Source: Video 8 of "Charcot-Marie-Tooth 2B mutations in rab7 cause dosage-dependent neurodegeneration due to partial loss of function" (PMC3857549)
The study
The authors use Drosophila to test how mutations in the small GTPase Rab7 that are found in patients with the neuropathy Charcot-Marie-Tooth 2B affect the protein's behaviour in neurons. Rab7 acts in the maturation of late endosomes.

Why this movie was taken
It belongs to a live-imaging set comparing wild-type Rab7 with several mutant versions, each filmed in the eye and in photoreceptor terminals. This one shows photoreceptor terminals expressing the patient mutation K157N. Green is Venus-tagged Rab7-K157N; red is spin-RFP, a marker of lysosomal compartments (spinster); overlap looks yellow or orange. Intact pupal eye-brain complexes (about 20-30% of pupal development) were dissected, held in agarose and imaged in 3D on a resonant-scanning confocal with a 63X glycerol lens. The methods give 30 s between time points and voxels of 0.096 x 0.096 x 0.5 µm. Single panel, with no printed clock or scale bar; the total duration is not stated.

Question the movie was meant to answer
How is Rab7-K157N distributed in photoreceptor terminals relative to the lysosomal marker, and does this distribution change over time?

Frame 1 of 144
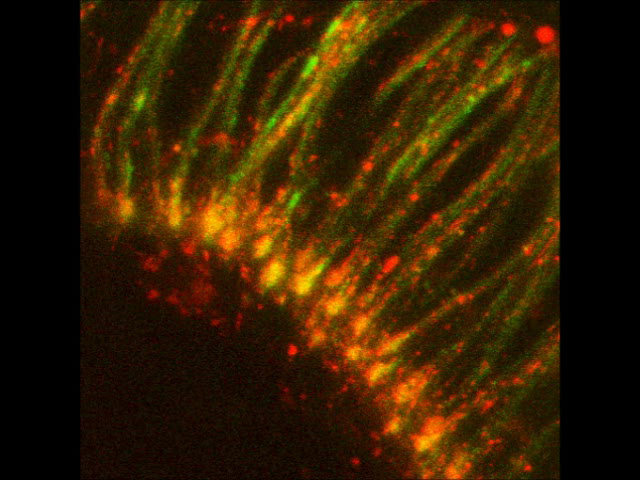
Photoreceptor axons from the developing pupal eye run in bundles into the optic lobe and end in a curved row of swollen terminals, probably still growth cones at this age. These endings lie far from the cell bodies, so they must sort and degrade membrane proteins locally or ship them back. Normally, Rab7 bound to GTP sits on late endosomes and recruits effectors for transport and for fusion with lysosomes; on GDP it can be extracted into the cytosol. In other work, CMT2B mutations loosen nucleotide binding, so K157N might change how stably Rab7 holds onto membranes. The movie tests this by following Venus-Rab7-K157N against spin-RFP.

At the start, the mutant protein fills the axons as a mostly smooth, diffuse signal, suggesting a large cytosolic pool, with a few elongated Venus-rich patches that carry little spin-RFP. Spin-RFP instead marks discrete puncta strung along the axons, many with little Venus, as expected of lysosomal carriers. Both markers are concentrated in the terminals, where they overlap broadly. Crowded compartments and cytosol could blend there, so overlap alone does not place Rab7-K157N on lysosomal membranes. Spin-RFP spots beyond the terminals lack obvious Venus; their cellular origin is unclear. Movement cannot be judged from one frame.

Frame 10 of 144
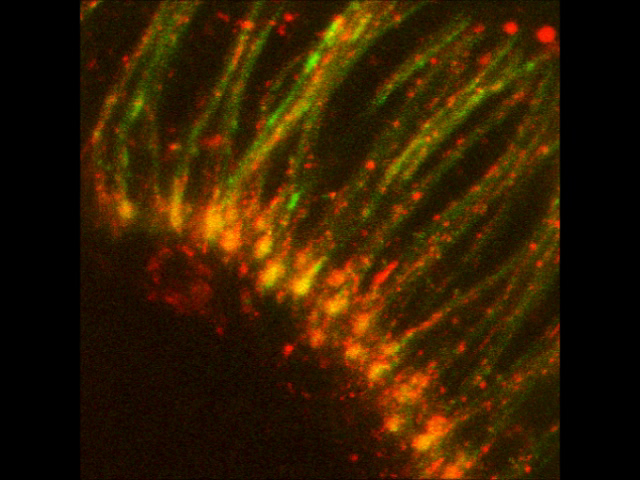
The photoreceptors are rearranging their spin-RFP carriers while their Rab7-K157N distribution holds nearly steady. The mutant still fills the axons smoothly, and its elongated patches in the left-hand bundle and just above the terminals stay in place, still poor in spin-RFP. They are therefore not fast-moving carriers; they may be local axon swellings holding cytosolic protein, or stationary membrane accumulations. Many small spin-RFP puncta change position along the axons, while some large ones barely move, consistent with mixed mobile and paused lysosomes. One elongated carrier near the terminals becomes longer and thinner along its axon, perhaps as it stretches or as neighbours line up. Several frames repeat the same image, so single puncta cannot be tracked reliably for direction or speed.

The terminals keep both markers. Beyond them, the scattered spin-RFP spots now form a ring around a dark centre without Venus, probably lysosomes around the nucleus of another cell, such as a glial cell or lamina neuron.

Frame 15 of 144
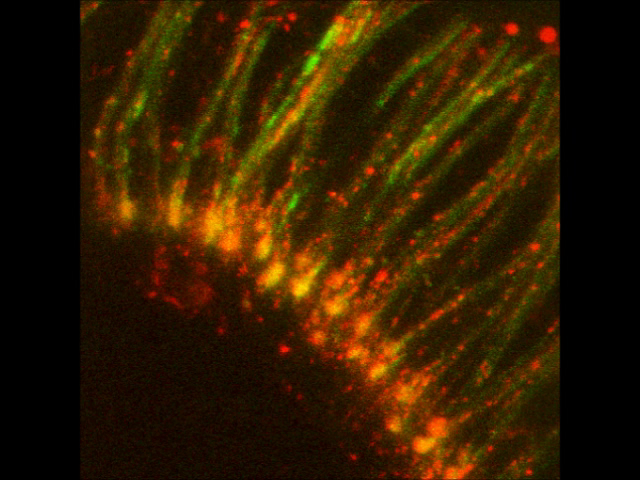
The photoreceptors reshuffle their spin-RFP carriers again while Rab7-K157N stays put, and the whole change comes in one image update at the end of the interval, about 30 s if each new image is one time point. Small spin-RFP puncta take new positions along many axons, though some large ones have hardly moved. The elongated carrier near the terminals is now short and compact, so its stretched form was transient: a tubular lysosome may have drawn back in, or aligned neighbours may have separated or tilted out of the plane.

The mutant protein keeps its smooth axonal signal, and its spin-RFP-poor patches hold their positions next to the moving lysosomes. This favours a cytosolic or anchored pool over one riding on those carriers. The terminals still hold both markers in place. The spin-RFP ring beyond them has become more broken, as expected if lysosomes move around a nucleus.

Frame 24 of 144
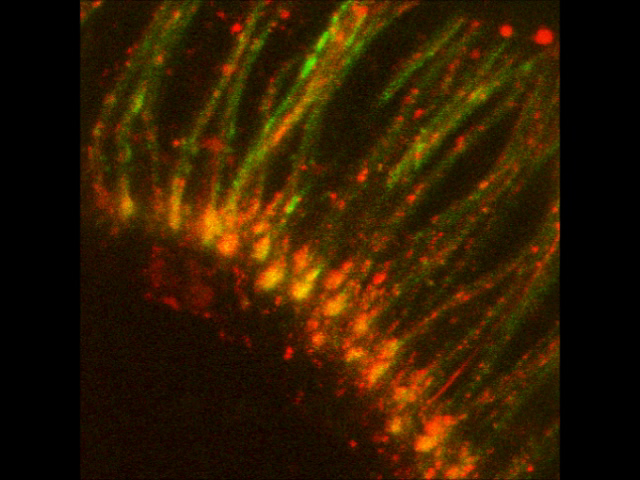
The axons keep moving spin-RFP compartments, and one of the Rab7-K157N patches starts to shift too. Two image updates show this. In the first, many small puncta change position and a thin spin-RFP streak appears between neighbouring terminals; by the second it is gone. A longer, straight streak then appears along the axons just above the lower terminals, with little Venus. These are probably tubular lysosomes or carriers moving fast along microtubules, though a punctum moving while the stack was collected could also be drawn out into a line. Their direction is unknown.

In the brightest bundle, the upper of two Venus-rich patches sheds a small remnant, and its main part slides toward the terminals, closing much of the gap to the lower patch, which stays put. Mutant protein can therefore move slowly along the axon in a compartment or swelling poor in spin-RFP. The patch just above the terminals lengthens briefly, then compacts without leaving its site. Some axons on the right lose Venus signal, more likely through a small focal shift than loss of protein. The terminals retain both markers with no clear change in overlap.

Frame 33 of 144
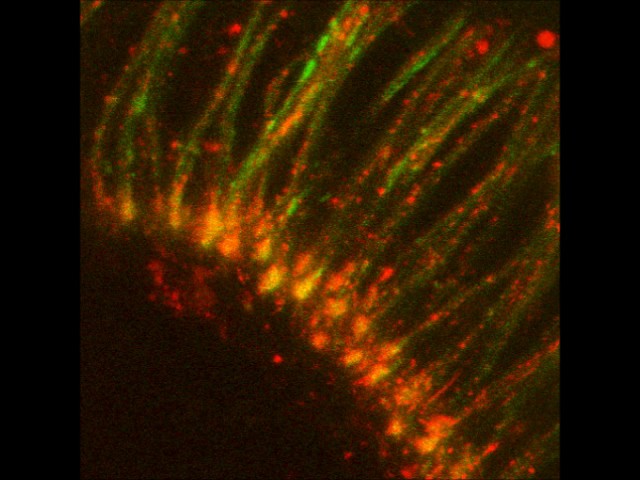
The axons keep relocating spin-RFP carriers along their length, while the main Rab7-K157N pools hold their places through two more image updates. The straight spin-RFP streak above the lower terminals shortens but stays in the same place, still with little Venus. Its persistence makes a smeared moving punctum unlikely and favours a tubular lysosome, or a row of carriers, lying along a microtubule track and partly retracting or leaving focus.

The Venus-rich patches remain in the bundles and above the terminals, and the upper patch in the brightest bundle pauses in its new place close to the lower one. A small Venus-rich fragment poor in spin-RFP, only faintly visible earlier, becomes clear beside the patch above the terminals and is still there at the second update. It may be a local accumulation of mutant protein or a thin process coming more fully into focus. One axon stretch on the right looks richer in Venus, which could also be focus. The terminals still hold both markers, without clear change in overlap.

Outside the axons, a large spin-RFP body shifts in the second update, probably in another cell type.

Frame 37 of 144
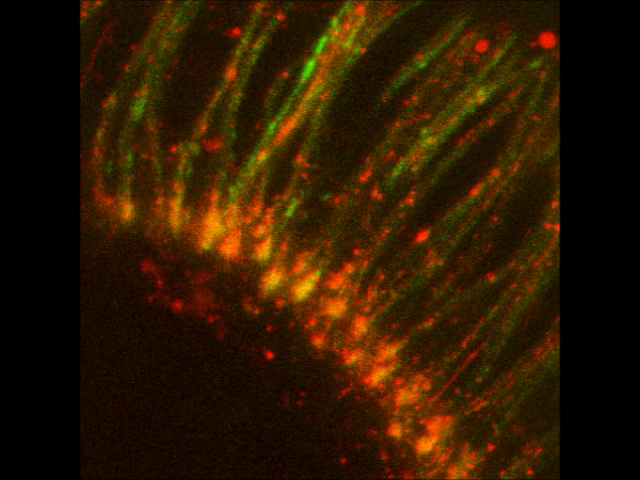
The axons are still moving spin-RFP compartments over long stretches while most of their Rab7-K157N stays anchored or cytosolic, all in one image update. The straight streak above the lower terminals has lengthened again, reaching further up the axons, away from the terminals. Shortening and then re-extending fits a tubular lysosome or a train of carriers sliding along a microtubule track, so its earlier shortening was not lasting retraction.

A large, Venus-poor spin-RFP body that sat beside the terminals is gone, and a similar one now lies further up the axons. This may be one lysosome travelling retrogradely toward the eye, where degradation usually matures, but a single step cannot prove identity.

The Venus-rich patches in the bundles, the one above the terminals and its faint neighbour all persist. One axon stretch on the right has lost Venus, probably through focus. The terminals keep both markers, with no clear redistribution of the mutant.

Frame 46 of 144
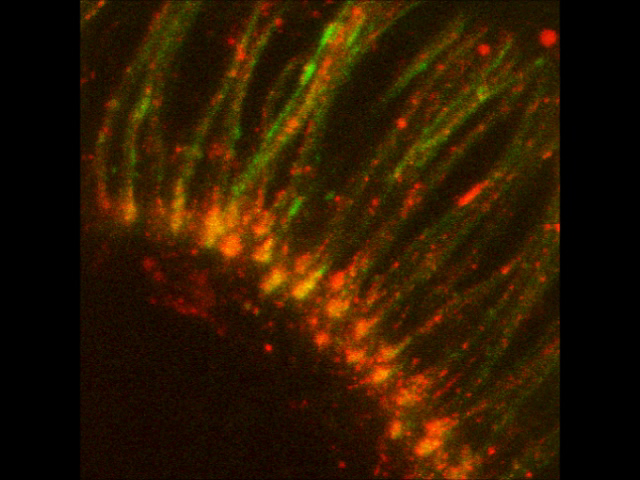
The axons move their lysosomal carriers in a stop-and-go way, and one Rab7-K157N patch reverses while the other pools stay, through two image updates. The large, Venus-poor spin-RFP body that had reached the mid-axon stays there for the first update. By the second it is gone, and a bright, elongated body lies further along the same axon path, toward the eye. If it is the same lysosome, it paused and then resumed retrograde travel, probably by dynein, which supports the earlier reading; smaller carriers already there could instead have clustered. Another compact spin-RFP body appears among the upper axons and then holds its place, as a paused carrier would.

The straight streak above the lower terminals survives the first update and is then reduced to short fragments, so that tubule or train was temporary.

In the brightest bundle, the two neighbouring Venus patches move apart. The upper one, which had crept close to the lower, slips back toward the eye, while the lower holds its site. The upper patch thus behaves as a slow, two-way mobile compartment or axon swelling poor in spin-RFP, whereas the lower is anchored. The other patches and the doubly labelled terminals persist, so most of the mutant is not visibly carried along by lysosome traffic.

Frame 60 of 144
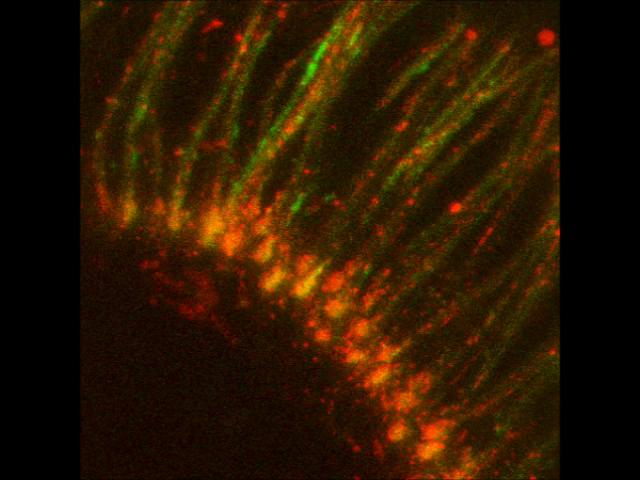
The axons now show that their large lysosomes do not simply head for the eye, and a mobile patch of Rab7-K157N joins an anchored one, through three image updates. The bright, elongated spin-RFP body in the mid-axon shortens in the first update, then rounds up and slips back toward the terminals over the next two, still with little Venus. This corrects the earlier picture of stop-and-go retrograde travel: if it is one lysosome, it reversed. Opposing dynein and kinesin motors could produce that, although a cluster of carriers pulling together would also look shorter.

The straight spin-RFP streak above the lower terminals re-forms in the first update and is gone by the second, so such tubules or carrier trains recur along the same tracks.

In the brightest bundle, the upper Venus patch slides toward the terminals again in the first update and meets the lower one. The two then stay in contact as one elongated patch, briefly notched between its halves. Two membrane compartments may have docked or fused, or a moving axon swelling may have met a fixed one; patches overlapping in neighbouring axons would look the same. The merged patch stays poor in spin-RFP. The terminals keep both markers, with no clear change in overlap.

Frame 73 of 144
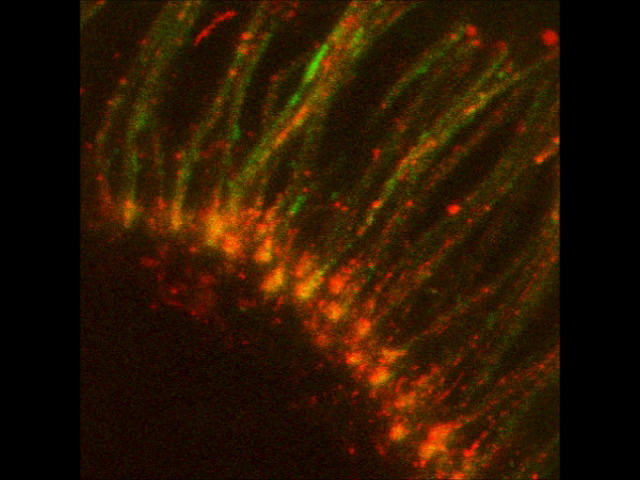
The large lysosomes now behave very differently from one another, and the axons release a small moving packet of Rab7-K157N while the main pools stay, through three image updates. The spin-RFP body that had rounded up and slipped back along the right-hand axons stays round and almost still, so its reversal ended in a pause, perhaps through balanced motors or tethering. By contrast, a compact, Venus-poor body between two left-hand bundles stretches into a long curved tubule in the last update. Lying outside the main axon bundles, it may be a tubular lysosome in a glial cell, although a neighbouring carrier joining it would look similar.

Near the terminals, small spin-RFP carriers shift and briefly form streaks along the axons, consistent with continuing traffic. On the terminal side of the brightest Venus patch, a small Venus-rich segment appears in the second update and lies further from the patch in the third, so mutant protein is probably moving down the axon from it. In a central axon, a stretch comes into view in the second update and shows beads carrying both markers in the third. Some axonal carriers may thus hold the mutant, although a spin-RFP spot crossing a Venus-filled axon would look alike. The terminals still hold both markers, so the mutant shows no net shift toward lysosomal carriers.

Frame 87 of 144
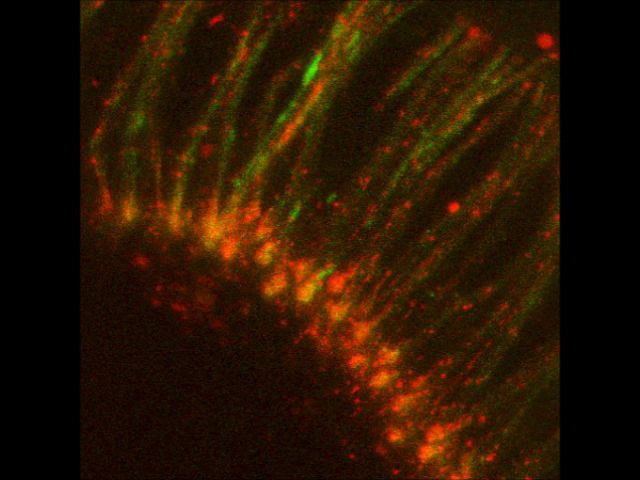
The photoreceptors carry a small packet of Rab7-K157N down one axon, while their main pools stay where they were through three image updates. The Venus-rich segment that left the brightest patch moves further toward the terminals in the first two updates and stops in the third. It is poor in spin-RFP, so a Venus-rich compartment, or a travelling bulge of axon cytosol, can move apart from labelled lysosomes. The patch it left shortens from its upper end into a more compact body at the anchored site.

The axon neck of one central terminal, Venus-rich from the beginning but weaker lately, sharpens again into a short streak poor in spin-RFP and keeps it to the third update. This could be local accumulation or the neck returning to focus. In a neighbouring axon, the beaded stretch draws up into a Venus-rich spot at its visible end, beside spin-RFP puncta, and is largely lost in the last update, so focus could explain it.

The long spin-RFP tubule between the left-hand bundles is compact again after one update, so its stretching was reversible. The round lysosome on the right stays paused as small carriers reshuffle around it. The terminals keep both markers, so the mutant still shows no net shift onto lysosomal carriers.

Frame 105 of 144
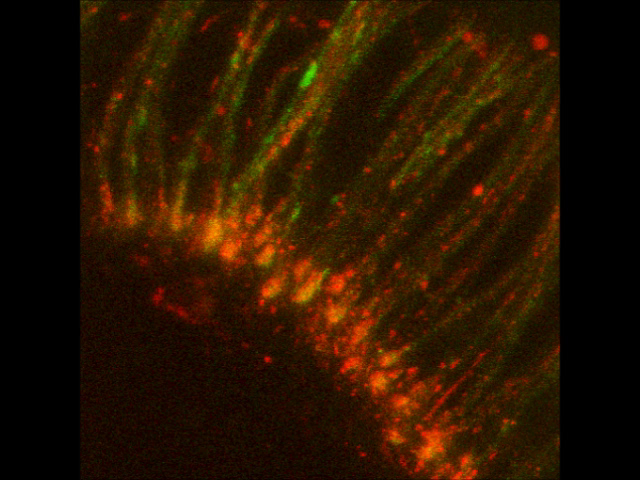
A large lysosome on the right-hand axons leaves its long pause, while Rab7-K157N keeps its main pools through four image updates. The spin-RFP body stretches along the axon but hardly advances during the first three updates, then rounds up and jumps toward the eye in the last. Dynein probably pulled it free of a tether or opposing kinesins. Its low Venus signal throughout suggests that little of the mutant protein rides on it.

Near the lower terminals, a long, straight spin-RFP streak appears in the second update, is reduced to a short piece, then extends again on nearly the same path, as tubular lysosomes or carrier trains would when reusing one microtubule track.

At the central terminal's neck, the Venus streak condenses into a spot at its far end in the first update, then fades to a thin spike, so its sharpening was temporary, through local dispersal or focus. The small Venus segment that had moved down the brightest bundle barely advances and then fades. The patch it left becomes more compact but stays anchored. The terminals retain both markers, with no clear change in overlap.

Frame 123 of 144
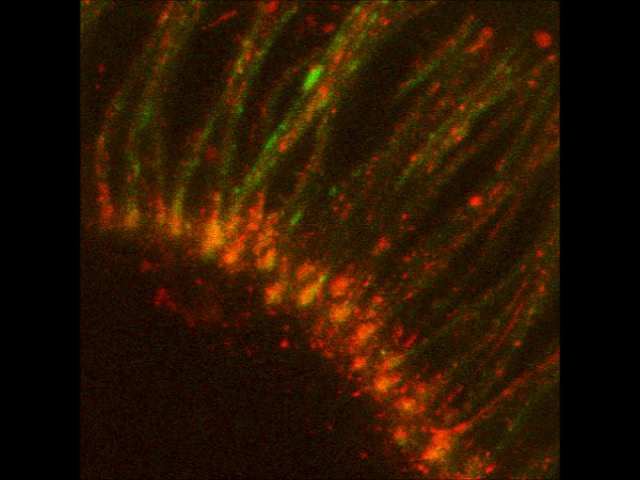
The photoreceptors keep sending lysosomal carriers along their axons, while Rab7-K157N stays largely where it was through four image updates. The straight spin-RFP streak above the lower terminals first shortens as its near end recedes from them; a longer streak then appears further up the axons. This fits tubular lysosomes or carrier trains sliding toward the eye, probably by dynein, although several could be passing in turn. By the last update, a nearly continuous spin-RFP line also joins the lowest terminal to its axon, perhaps as carriers line up there or the axon enters focus.

The round lysosome on the right slips slightly back toward the terminals and pauses again, so its earlier jump did not start sustained retrograde travel.

Below the brightest patch, the same bundle develops a sharper Venus-rich stretch that persists and stays poor in spin-RFP, suggesting local accumulation of mutant protein, or tilt. The other Venus patches hold. The terminals retain both markers, with no net shift in overlap.

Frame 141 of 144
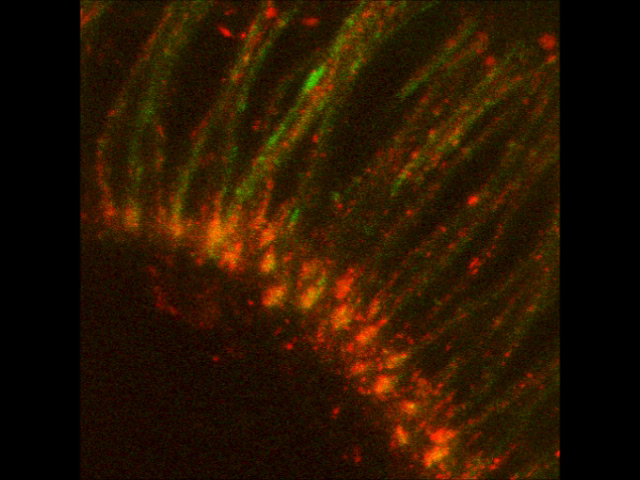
The terminals send spin-RFP compartments into their axon necks and then lose the connection, while Rab7-K157N keeps its main pools through four image updates. One terminal in the middle of the row grows a spin-RFP tail along its axon over the first three updates. By the fourth only a short spike remains, as if a lysosomal tubule or carrier train left, broke up or drew back. The line at the lowest terminal likewise breaks into scattered puncta, so it was temporary.

On the right, a short spin-RFP rod appears in the third update and becomes a cluster of puncta in the fourth, through fission or separating carriers. The round lysosome nearby stays paused. The tubule between the left-hand bundles bends, then compacts again.

The brightest Venus patch lengthens slightly without leaving its site, and the Venus-rich stretch below it persists. The mutant thus remains mostly diffuse or in spin-RFP-poor patches along axons, which hold their sites in this interval although some moved earlier. Both markers still overlap in the terminals, but this resolution cannot show whether they share membranes.

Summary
Photoreceptors must degrade or ship back membrane proteins from terminals far from their cell bodies. If each new image is one 30 s time point, the movie covers about 15.5 minutes. Throughout, Rab7-K157N fills the axons diffusely, with a few brighter patches poor in spin-RFP, and overlaps spin-RFP in the terminals. Meanwhile, lysosomal carriers keep moving. Straight spin-RFP streaks come and go near the lower terminals (from about 2.5 min, frame 24). A large body leaves the terminals at about 4 min (frame 37), lies elongated on the right-hand axons at 5 min (frame 46), rounds up and slips back by 6.5 min, pauses, jumps toward the eye at 11.5 min, then slips back slightly and pauses again. Opposing motors and tethering probably explain this.

Not all Rab7-K157N stays put. In the brightest bundle, an upper Venus patch creeps toward an anchored lower one, retreats, then slides down and merges with it at about 5.5 min (frame 51). A small Venus segment then leaves the merged patch toward the terminals (frames 69 to 82) and stops. Over the movie, terminal Venus falls by about half and spin-RFP by about a third. Terminals therefore look richer in spin-RFP, most simply because Venus bleaches faster.

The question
Partly answered. Rab7-K157N is mostly diffuse along axons, with patches that carry little spin-RFP, while large lysosomal carriers show little Venus (frames 1, 24, 46); a few small axonal beads may carry both (frame 73). In the terminals the two markers overlap broadly from start to finish (frames 1 to 141), but crowded compartments and cytosol cannot be separated there, so membrane sharing is unproven. The broad pattern is stable: lysosomes move without visibly taking the main mutant pool along, and Venus does not build up on them. The Venus-to-spin-RFP balance in terminals falls mostly by about 9 min and then levels off. It falls as much in the wild-type movie, so it is no evidence of mutant dissociation or degradation. Wild-type Rab7 also fills axons and overlaps spin-RFP in terminals, but shows more discrete round Venus puncta near them, so K157N looks smoother. Other work finds K157N more GTP-bound and slower to exchange on endosomes (PMC10527268), so this diffuse look may reflect overexpression or incomplete membrane targeting. One movie per genotype cannot decide.

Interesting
1. Rab7-K157N patches poor in spin-RFP can be anchored, like the lower bright patch and the one above the terminals, or mobile, moving both ways and merging. They could be axon swellings, aggregates or late endosomes without spinster. A long-lived, spin-RFP-poor patch also occurs with wild-type Rab7, so such patches are not unique to the mutant. I am fairly sure of the movements, not of their nature. FRAP of Venus, a membrane marker, single-axon labelling and electron microscopy would separate these.

2. Spin-RFP bodies stretch into streaks or tubules and shorten again, and one large body reverses. In fly muscle, lysosomes labelled by the same marker extend, retract, fuse and divide (PMC4574298), and lysosomes can bind both kinesin and dynein (PMC9452499). I am fairly sure of the shape changes, but not of single-organelle identity. Faster single-plane imaging, photoconverted spinster and dynein or kinesin knockdown would test it.

3. Spin-RFP forms a changing ring beyond the terminals, without obvious Venus, most complete at frame 10 and broken afterwards. It may mark lysosomes around another cell's nucleus, implying expression outside photoreceptors or transfer from them. Spin-RFP bodies beyond the terminals also occur in the wild-type movie, so they do not depend on the mutation. I am only moderately sure of the ring. Nuclear, glial and neuronal markers, plus spin-RFP driven only in photoreceptors, would resolve this.

